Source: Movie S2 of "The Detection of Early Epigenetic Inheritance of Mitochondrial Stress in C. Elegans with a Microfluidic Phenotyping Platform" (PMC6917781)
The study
The authors build a PDMS chip with eight parallel lanes to culture C. elegans mothers from the L4 larval stage, then trap and image their embryos, to test whether doxycycline-induced mitochondrial stress affects progeny.

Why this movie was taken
It documents the worm-loading step. One culture chamber (the large rectangle) is filmed in transmitted light, with no fluorescence, as an L4 suspension is driven in pulses from the media outlet towards the media inlet (protocol: 3 µL at 625 nL/s with 2 s breaks). Worms appear dark. A row of 32 constriction filters closes each end: 24 µm wide on the serpentine (outlet) side, 10 µm on the inlet side; the frames do not label which is which. Strain (hsp-6::gfp in the main study) and treatment are not stated for this movie. Real-time video; frame interval not given, and many frames are duplicates. The printed bar reads 0.5 mm, but the stated chamber size (1540 × 2385 µm) suggests about half that.

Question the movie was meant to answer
How do L4 larvae behave at the filters and in the chamber during loading?

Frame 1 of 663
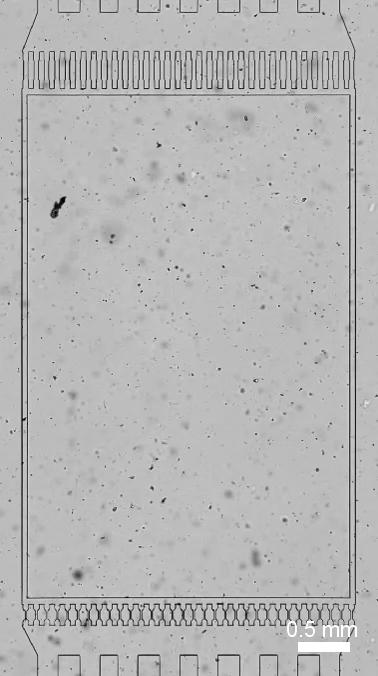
The system is a C. elegans L4 larva meeting a gap about as narrow as its own body. From other work, an L4 is roughly 0.6 mm long and 25-35 µm thick: a fluid-filled tube under pressure, wrapped in a flexible collagen cuticle and bent by four longitudinal bands of body-wall muscle. This hydrostatic skeleton lets the larva deform and recover. A 24 µm constriction should therefore pass it when flow pushes or when it wriggles into line, while a 10 µm one should hold it back. L4 suits this step because the animal is still slim and carries no eggs; it later becomes the mother whose embryos are studied. The movie probes whether pulsed flow can bring larvae through one filter row, keep them in the chamber, and leave them moving.

At present the chamber holds no recognisable larva. By the stated chamber size, an L4 should span about a quarter of its length, but the largest dark body, near one side wall, is only about 0.1 mm long and is probably debris, as are the scattered specks. No larva is evident at either filter row, one with long straight channels and the other short and scalloped, so entry has yet to begin.

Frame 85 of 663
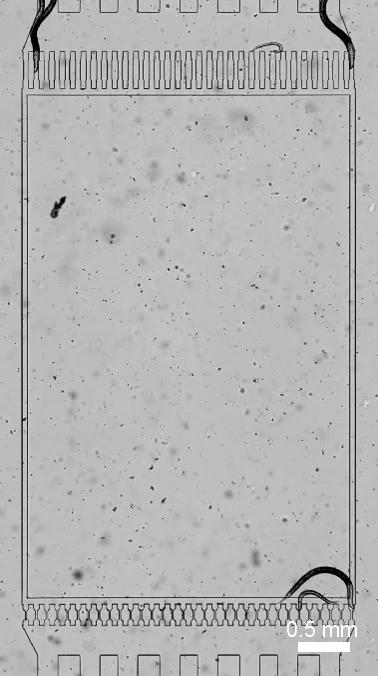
Loading has begun, and one L4 shows the whole route: it threads a long straight channel head-first, squeezes through and is carried to the far barrier. Its pale, hooked head emerges first, and its fine tail trails as it crosses mid-chamber at about 0.4 mm per frame. Inert specks drifted at a similar rate before any larva arrived, so flow is the likely carrier. A smaller larva clears a neighbouring channel and crosses just ahead of it. Both stop at the scalloped row, which suggests that the straight channels are the 24 µm outlet side and the scalloped gaps the 10 µm barrier; the scalloped constrictions are also visibly narrower.

The larger larva is about 0.7 mm long, consistent with L4. The smaller is about half that, so the suspension also contains younger larvae. With one end still at the barrier, the larger larva swings its free end back into the chamber, then arches. This suggests working body-wall muscle, though changing flow could contribute. Upstream, other large larvae now hold their tips in the outermost entry channels. A slender, see-through body lies across the entrances without moving, so it may be a dead larva or a shed cuticle.

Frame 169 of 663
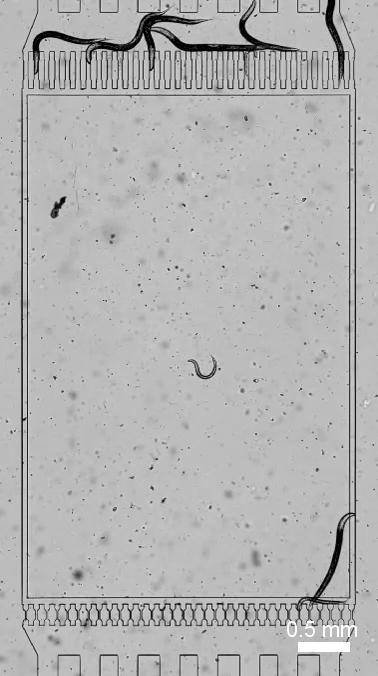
The thick L4s are queuing at the entry filter while a smaller larva gets through, as expected if body girth sets the resistance. More large larvae arrive and insert their tapered tips, but none is seen to pass. Several curl, lie across the entrances or back out, so an inserted tip does not commit the body. Their mid-bodies are roughly 35 µm wide, so passing 24 µm means squeezing fluid and tissue along the tube, probably needing a stronger flow pulse.

A slender larva hooks into an entry channel and is then gone from it; soon a similar one appears curled in mid-chamber. It is probably the same animal, swept in by flow.

At the far barrier, the L4 alternately arches and extends with one tapered end held at the gaps, strengthening the case for active muscle. Its pale free end is probably the head, where the pharynx lacks dark gut granules. The small larva beside it also swings but stays held, so even this slimmer body is retained so far.

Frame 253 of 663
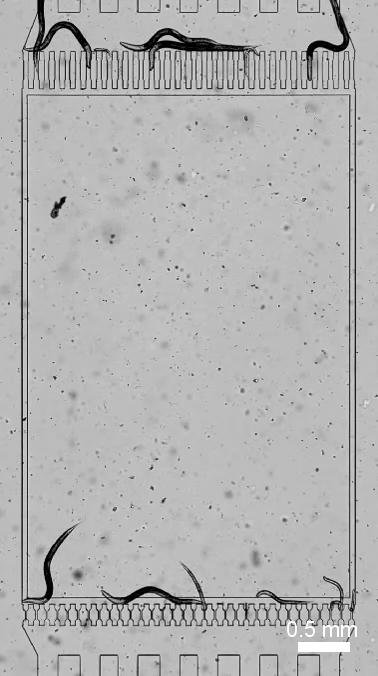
After a long queue, another thick L4 gets through the entry filter, showing that the tight fit slows these animals without excluding them. Its pale, hooked head emerges from an outermost channel and curls into the chamber corner, then the body follows and the animal drifts to the far barrier directly below, fine tail trailing. It covers 0.2-0.25 mm per frame, while its neighbours barely leave their places, so flow is probably the carrier. Its flexible cuticle and fluid-filled body probably let it deform in the gap, though its own wriggling may have helped.

The first L4 leaves its corner and travels along the barrier to the middle, bending and then flattening. This movement runs across the main flow, so muscle-driven crawling is the likelier cause and the animal is probably unharmed.

Younger larvae enter too, the slender ones roughly 0.35-0.4 mm long and the tiniest about 0.15 mm. The curled small larva joins the barrier. A tiny one soon threads one end right through the outermost 10 µm gap, then draws back, so body girth alone may not hold the smallest animals. None escapes here, while other L4s still queue upstream.

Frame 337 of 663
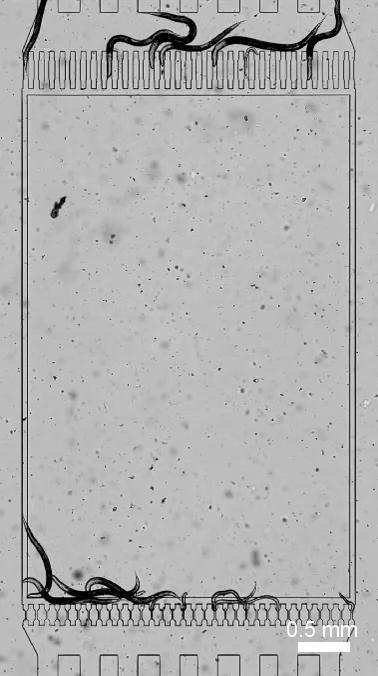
The far barrier now sorts the animals by girth: thick L4s gather against it, while one of the tiniest larvae slips through. In the outermost gap, a tiny larva has had one end threaded through the constriction for some time. It then slides on until part of it lies beyond the row, and by the next moment it is gone, while another tiny larva stays in the gap. A larva of L1 length is only about 10 µm wide by a width-length relation from other work (PMC9910635), so flow could push it through with little squeezing. Its later path is out of view.

Upstream, two more L4s enter, both with a pale, blunt, hooked head leading and a fine tail trailing. The first advances slowly through its channel before it is released and hangs in mid-chamber as a J; the second comes through an outermost channel. Muscle-driven probing may align the body while flow does most of the pushing.

The L4s in the chamber overlap near one corner, where they keep arching, crossing and extending, one now up the side wall. These changing postures suggest muscle contraction after the squeeze, though contact and flow also shift them. Other L4s still insert their tips and withdraw.

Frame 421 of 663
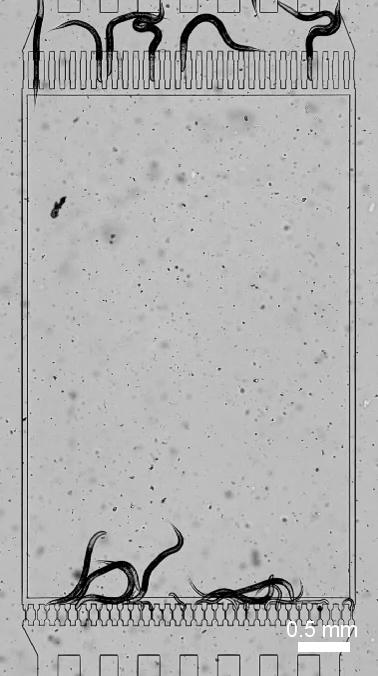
The trapped L4s now show strong evidence of active muscle. One at the barrier winds into a tight closed loop about 0.1 mm across and later opens out. Such deep bending needs body-wall muscle shortening along one side while the other relaxes, which flow alone would hardly produce. Others raise pale, probably head, ends back into the chamber, and several spread from the corner toward the middle of the barrier. This resembles exploratory turning and crawling, perhaps helped by pauses in flow.

Two more L4s enter, each with its pale, hooked head leading, and drift to the barrier with the fine tail upstream, so head-first entry is now the repeated pattern. Two slender larvae, about 0.4 mm long, also cross. Slim larvae bend upright at the gaps; none is seen to pass them in this interval.

At the entry filter, one L4 pushes a fine, probably tail, tip through an outermost channel, then stalls there, stretched straight. An earlier L4 came through this same channel head-first without such a delay, so the channel alone is not the block. Its thicker mid-body probably limits passage, while neighbours keep coiling and probing.

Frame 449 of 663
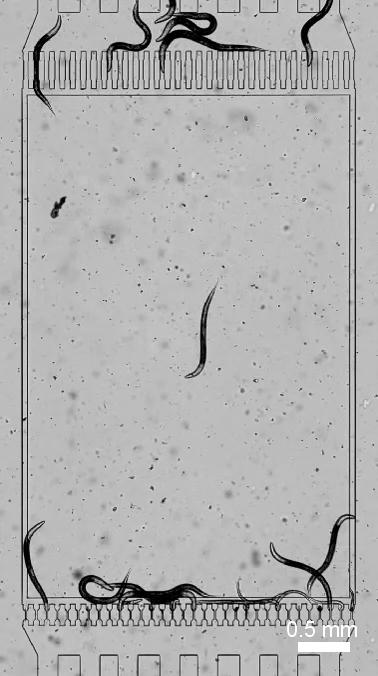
Another L4 enters head-first, repeating the earlier pattern. Its pale, blunt, hooked end emerges from an entry channel near one side, the body follows within about eight frames, and the animal then crosses to mid-chamber with its fine tail trailing upstream. Emergence and crossing take little time compared with the long queuing, so alignment and the first squeeze of the mid-body probably set the pace, and flow does most of the rest.

The L4 stalled in the outermost channel contrasts with this. It slips back slightly, advances again and still is not through. The end protruding into the chamber looks finely pointed, so it may be going in tail-first, its pale head still probing upstream.

At the barrier, one L4 near the corner keeps its tail end at the gaps while its head end curls to the wall, straightens and bends again, probably under muscle control. Several neighbours, raised shortly before, now lie flattened together, perhaps pressed by the pulse carrying the newcomer. No larva is seen beyond the gaps in this interval.

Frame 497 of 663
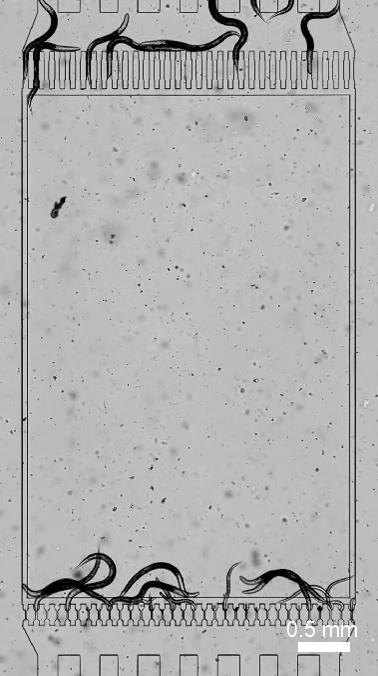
Entry has slowed while the trapped L4s stay vigorous. The newcomer leaves mid-chamber quickly and joins the barrier group, but no other larva is seen crossing. In the outermost entry channel, the stalled L4 slips back until almost no tip protrudes, then pushes its fine tip into the chamber again. Such back-and-forth fits a mid-body that jams while pulsed flow and the animal's own pulling oppose each other.

At the barrier, one L4 reaches up the side wall and another winds into a tight spiral about 0.1 mm across, which has opened by the end. This repeats the earlier deep coiling, so body-wall muscle probably still bends and releases well after the squeeze. Near the opposite wall, two L4s stand upright, then bend over away from it. Some raised tips are fine, pointed tails, so a raised end is not always a head, as I had tended to assume. The gaps still hold every L4 I can follow. In the outermost gap, however, a tiny larva now has one end threaded right through the narrow part and stays there.

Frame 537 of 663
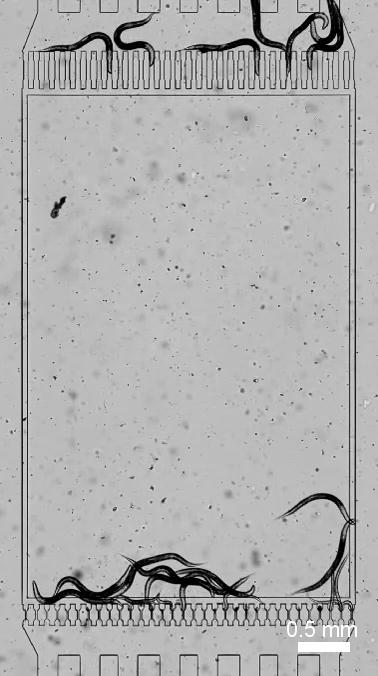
The entry jam proves reversible: the L4 stalled in the outermost channel finally gets through, about 130 frames after its tip first reached the chamber. It holds its tip there for a while, then much of its body is suddenly in the chamber, and flow sweeps it toward the barrier. The leading end is a fine, curved tail and the pale head comes last, so head-first entry is not required. A second L4 soon emerges from a channel near the opposite side, this time with its pale, hooked head leading, and it is free within about six frames. Passage seems to hinge on the mid-body clearing the constriction, and going tail-first may make that harder. Entry had paused, not tapered off.

The second newcomer is probably the L4 arched near the far end of the side wall, touching another L4 that now extends up that wall from the barrier.

The other trapped L4s draw into a loose, overlapping row of S-shaped bodies. Their changing bends suggest continued muscle activity, though contact and flow could help align them. Small larvae dip their ends into the gaps, one right through the narrow part, but none is seen to leave.

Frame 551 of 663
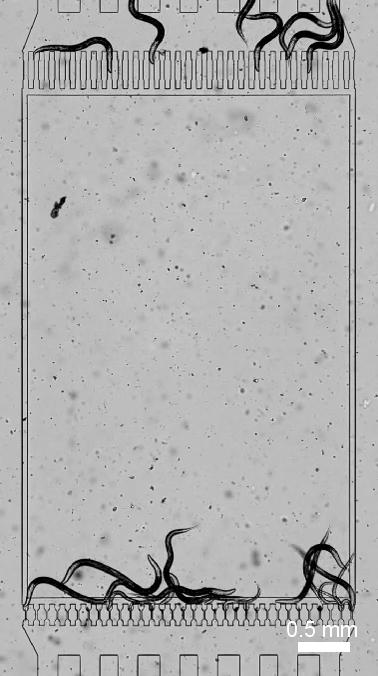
The L4s at the barrier are pushed together and then spread out again, probably as flow and muscle take turns. The newcomer arched on the side wall drops quickly into the corner group, as flow would carry it, and the central animals lie low in overlapping rows. They then rise: one central L4 lifts an end, arches it and stands nearly upright, while those in the corner cross, lean apart and bend into tall arches. Such large bends directed back upstream fit body-wall muscle working during weak or paused flow, though I cannot see the flow itself, and neighbours may also lever each other up. The upright animal ends in a fine, probably tail, tip, so its head is probably down at the barrier. Several slim larvae bend and coil beside the corner L4s, still on the chamber side.

Upstream, two L4s swing from lying near the entrances to extending back upstream while apparently keeping their tips inserted. None passes, so better alignment alone is not enough.

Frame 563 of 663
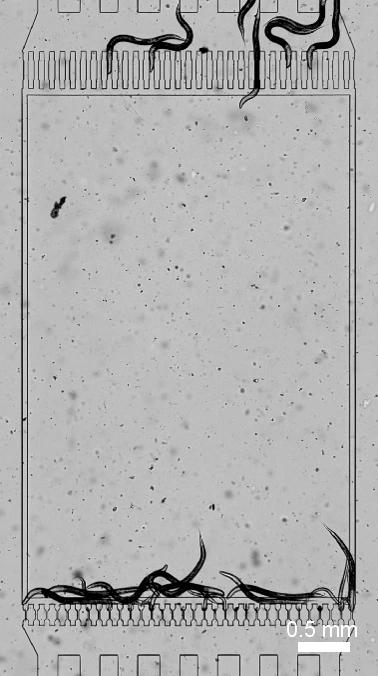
Entry resumes while flow is running, and the squeeze limits its pace. One L4 advances step by step through an entry channel until its pale, hooked, probably head end protrudes, with the following body drawn straight. A drifting speck now serves as a tracer for the flow I could not see before: it covers about 1.5 mm toward the barrier while the larva's tip gains only roughly 0.1 mm. The body in the channel is probably held back by wall friction and its own girth. Neighbouring L4s swing and coil with their tips inserted, but none passes.

At the barrier, an L4 in the corner first rears nearly straight with its pale, blunt head upstream, then arches over. The group lies lower by the time the tracer appears, so flow probably helps press the animals down. Even so, a central L4 swings its fine, upstream-pointing tail end from one side to the other as the speck approaches, suggesting that body-wall muscle can still bend it in moving fluid. No larva is seen beyond the gaps.

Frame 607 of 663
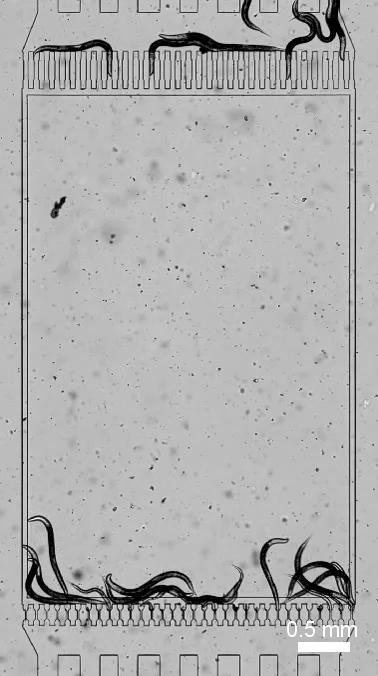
The L4 that was inching through the entry channel now clears it, confirming that the squeeze is the slow step. It emerges with its pale, hooked head leading and its fine tail still at the channel mouth, then leaves mid-chamber by the next sampled moment and presumably joins the barrier group. No other larva is seen entering. Upstream, several L4s keep one tip inserted while their bodies lie across neighbouring entrances; one flattens, arches and flattens again. Flow probably pins them side-on, so they may hinder their own passage.

At the barrier, the animals first lie low and overlapping, then lift and separate towards both corners. Several raise pale, blunt heads upstream with hooked tips, a posture that fits head and body-wall muscles probing while the rest of the body braces against the gaps or neighbours. The rise may coincide with weaker flow, but no tracer shows this. Slim larvae also remain in the chamber, and none is seen beyond the gaps.

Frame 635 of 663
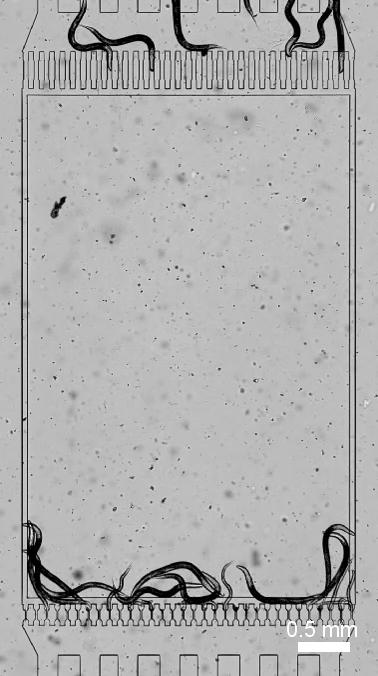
The L4s now in the chamber keep moving vigorously while entry pauses, so the squeeze appears to leave muscle control intact. One central L4 gives the clearest case: it hooks its end over, winds into a loop about 0.1 mm across, loosens it, then spreads into a broad arch and flattens among its neighbours. A graded coil and release, with nearby bodies doing different things, points to body-wall muscle bending one side and then relaxing, not to a shared push from flow. In both corners, L4s with their bodies against the barrier rear up and repeatedly bring pale heads to the side walls. They may be exploring by touch, or flow may simply be weaker there.

Upstream, the L4s lying across the entrances swing their bodies back while keeping tips at or in the channels. None passes, so relieving that side-on blockage is not enough without an effective push. A speck crosses mid-chamber before the barrier group lies lower, consistent with another pulse. No larva appears beyond the gaps.

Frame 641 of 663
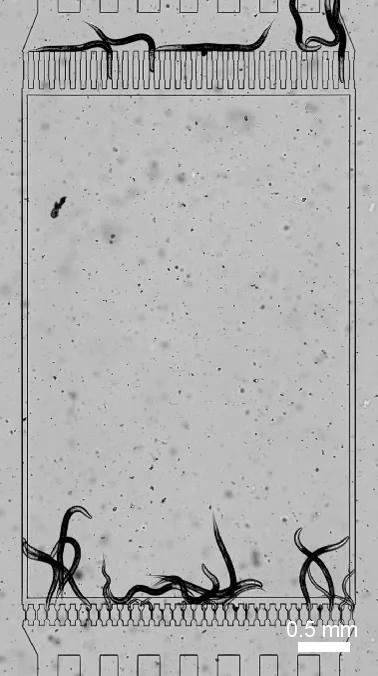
The L4s on the two sides of the entry filter now behave in opposite ways: those upstream are laid flat while those in the chamber rear up. Upstream, two L4s drop from hanging postures to lie across several entrances, one swinging fast enough to blur. Such an abrupt sweep fits a flow pulse pinning them side-on, although one keeps a fine, raised tail. Neighbours still have tips inserted, but none passes.

At the barrier, one corner L4 rises steadily and hooks its pale head over, beside another bent into an open loop. In the opposite corner, two L4s cross and curl their heads apart. Near the middle, an L4 goes from a low arch to nearly upright, fine tail upstream. These different bends point to body-wall muscle acting animal by animal. If a pulse is running, my idea that flow presses the group down is too simple; it may already have ended, and no tracer settles this. Most tapered ends only dip into the gaps, but near one corner a slim larva now holds one end through the narrow part, with its body still in the chamber.

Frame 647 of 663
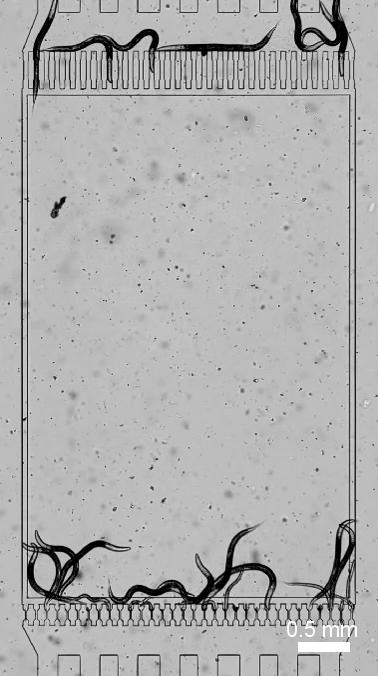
A new L4 threads its leading end quickly through an outermost entry channel, then stalls with only a short, fine tip in the chamber. That end looks like a tail, so this is probably another tail-first attempt, stopping where the thicker body meets the constriction. The sudden arrival suggests a flow pulse. Yet one trapped L4 stays upright, fine tail upstream, as the tip appears, further weakening my idea that pulses simply press the group down.

Instead, the trapped animals change posture individually. One corner L4 lowers its hooked pale head gradually and stretches it toward mid-chamber; in the opposite corner, two crossed L4s come together along the side wall. The upright central L4 later bends its tail over as its neighbour's low curve becomes a tall arch. Body-wall muscle probably drives these different bends, with contact also shifting bodies. A slim larva tips from upright to flat along the gaps. The slim larva near one corner still has an end through its gap, but none leaves the chamber.

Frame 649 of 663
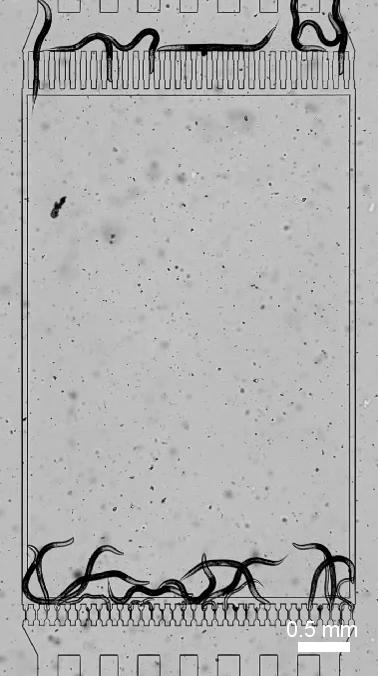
The trapped L4s change posture a great deal while the animals at the entry filter barely move, which favours body-wall muscle over a shared flow pulse as the main cause. In one corner, three pale, probably head, ends now reach toward mid-chamber. One has unfolded from the side wall, one arches and another stretches low above the barrier. In the opposite corner, two L4s that stood close together by the wall bend apart, one hooking its head inward and the other curling toward the wall. Near the middle, fine tails sweep down to opposite sides while a pale head between them lifts upright. A neighbouring L4 largely keeps its S-shape through all this, so the animals are not simply being pushed together.

The L4 in the outermost entry channel bows its upstream body but gains no ground, so bending there does not free its probably jammed mid-body. The specks that stay put are probably stuck and cannot report flow, so a weak current remains possible. The slim larva threaded into a barrier gap now pokes its fine tip just past the row, about 25 µm, while the rest of it stays inside.

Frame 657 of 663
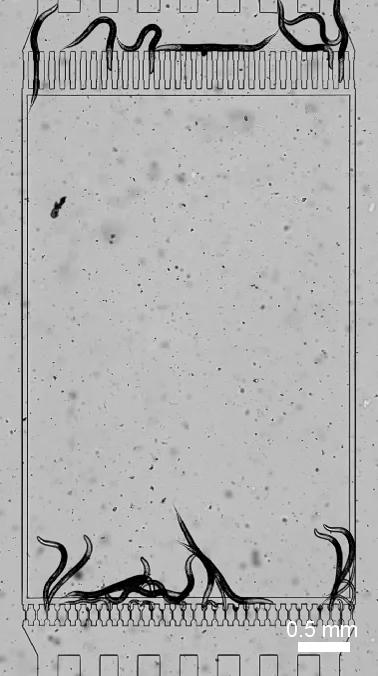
The trapped L4s now bend in closely matched pairs rather than each on its own, so contact between neighbours probably helps shape their posture. In one corner, two L4s first cross in a figure-eight, then stand side by side from nearly the same gap with their pale heads free. In the opposite corner, two curled animals straighten against the wall and hook their heads the same way. Near the middle, two fine-tailed bodies swing from crossing low to leaning upstream together, while their neighbours flatten into a tight bundle. In other work, crowded C. elegans align their undulations because their bodies block one another; here muscle probably supplies the bending and contact the alignment. My earlier stress on independent movement was therefore too strong.

At the entry filter, one L4 backs its tip out by about 50 µm while another, near the opposite side, pushes slightly deeper. Such opposed shifts suggest the animals' own pulling more than a common pulse. The L4 jammed in the outermost channel swings its upstream end but gains almost nothing. At the barrier, the slim larva's tip still protrudes about 30 µm past its gap without the body following.

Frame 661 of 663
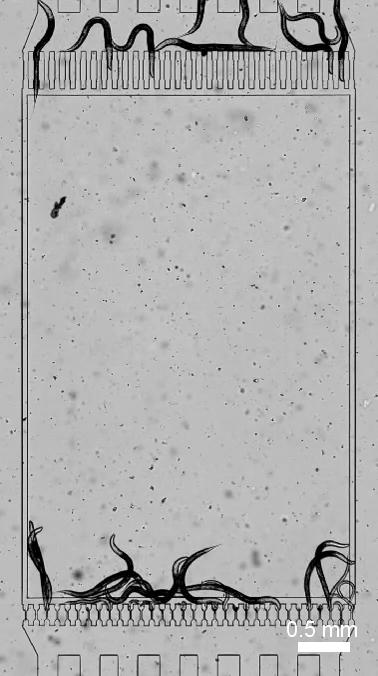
More L4s reach the entry filter while those already queued gain no ground, so supply is not what limits loading at this point. Two large bodies extend in from upstream, tapered ends leading, and come to rest against the L4 lying across the entrances. That animal's raised end flattens at about the same time. A weak pulse could explain both, but the inserted tips hardly move and the L4 jammed in the outermost channel only bows further upstream.

In the chamber, the matched pairs prove temporary, so contact probably couples neighbours only while they touch. Near the middle, one fine-tailed L4 swings upright and bends over to the other side as its former partner sinks along the barrier and a pale head nearby rises. In one corner, two L4s part, then arch together toward the wall; in the opposite corner, two wrap around each other against it. Body-wall muscle probably drives these swings. The gaps still hold every L4 I can follow, and the slim larva whose tip had passed its gap begins to draw back.

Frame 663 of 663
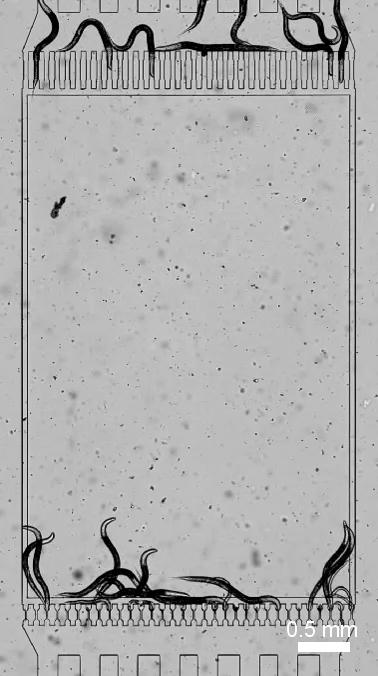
The L4 jammed in the outermost entry channel now loses ground: its fine tip withdraws from the chamber by nearly 0.1 mm as its upstream body bends further. Neighbouring inserted tips hold their depth, so this animal is probably pulling itself back rather than yielding to a shared reversal of flow. One newly arrived L4 also lifts its tapered end off the entrances.

At the barrier, contact keeps coupling and releasing neighbours. In one corner, the two L4s that wrapped together unwind, their pale heads curling apart; in the opposite corner, two that arched apart close up side by side along the wall. Near the middle, the upright fine-tailed L4 drops into the bundle while two pale, hooked heads stand upstream, probably by muscle bending.

The movie thus ends with ten L4s loaded, one squeeze at a time, and with those in the chamber still vigorous. No L4 is seen beyond the gaps. The smallest larvae are not reliably held: one slipped out through the outermost gap midway, and a slim one is still threaded into a gap now.

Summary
A C. elegans larva is a pressurised, flexible tube bent by body-wall muscle, so it can deform through a gap slightly narrower than its body when flow pushes it. The chamber starts without recognisable larvae (frame 1). One L4 then threads a straight channel head-first, crosses and stops at the scalloped barrier, with a younger larva just ahead (frames 43-57). Thick L4s queue, insert tapered tips and often withdraw (frame 169), and nine more enter one at a time between about frames 233 and 573. Once free, an L4 drifts at roughly 0.2-0.5 mm per frame, much like loose specks, so flow probably carries it. A speck far outpaced an L4 still in its channel (frame 563), which supports the squeeze as the slow step. The trapped L4s gather at the barrier and arch, rear and coil (frames 379-663), so body-wall muscle probably still works after passage. One of the tiniest larvae slips out through the outermost barrier gap (frames 309-315). No L4 enters after frame 573, although more arrive (frame 661), and one in an outermost channel backs out by frame 663.

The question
The movie answers this largely. At the entry filter, L4s insert one end, bend, lie across the entrances, stall or retreat, and pass one at a time. In the chamber, they cross rapidly, collect at the far filter and keep moving. None of the ten that entered is seen to escape, whereas at least one tiny larva does and others thread an end through the gaps (frames 219, 463 and 635-663), so the barrier selects by girth. Entry through the straight channels, and the visibly narrower scalloped gaps, imply that these are the 24 µm and 10 µm sides, although neither is labelled. Pulse timing, the fraction of L4s loaded and lasting health are not shown; without a frame interval, speeds are known only per frame.

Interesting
First, nine of the ten L4s enter head-first, each clearing within about 4-20 frames of its head emerging. The one that entered tail-first took about 130 frames (to frame 519), and a second tail-first animal was still stalled at the end. Two head-first L4s used the same outermost channel quickly (frames 233-245 and 325-329), so the channel alone does not explain it. Tail-first entry may let the free head and body pull against the flow. Confidence is moderate for the pattern and low for its cause; score orientation against passage time, comparing paralysed with mobile L4s.

Second, neighbours at the barrier briefly adopt matching bends, then separate (frames 657-663). Mechanical contact may couple their undulations, as reported in crowded worms. Confidence is moderate for coupling and low for its cause; vary worm density and flow, and include touch-insensitive mutants.

Third, many trapped L4s raise pale, probable heads upstream (frames 607 and 663). This could be flow-guided orientation, escape behaviour or passive anchoring, and upstream tails (frame 647) argue against a uniform response. Confidence is low; track marked heads with flow on, off and reversed, using paralysed controls.

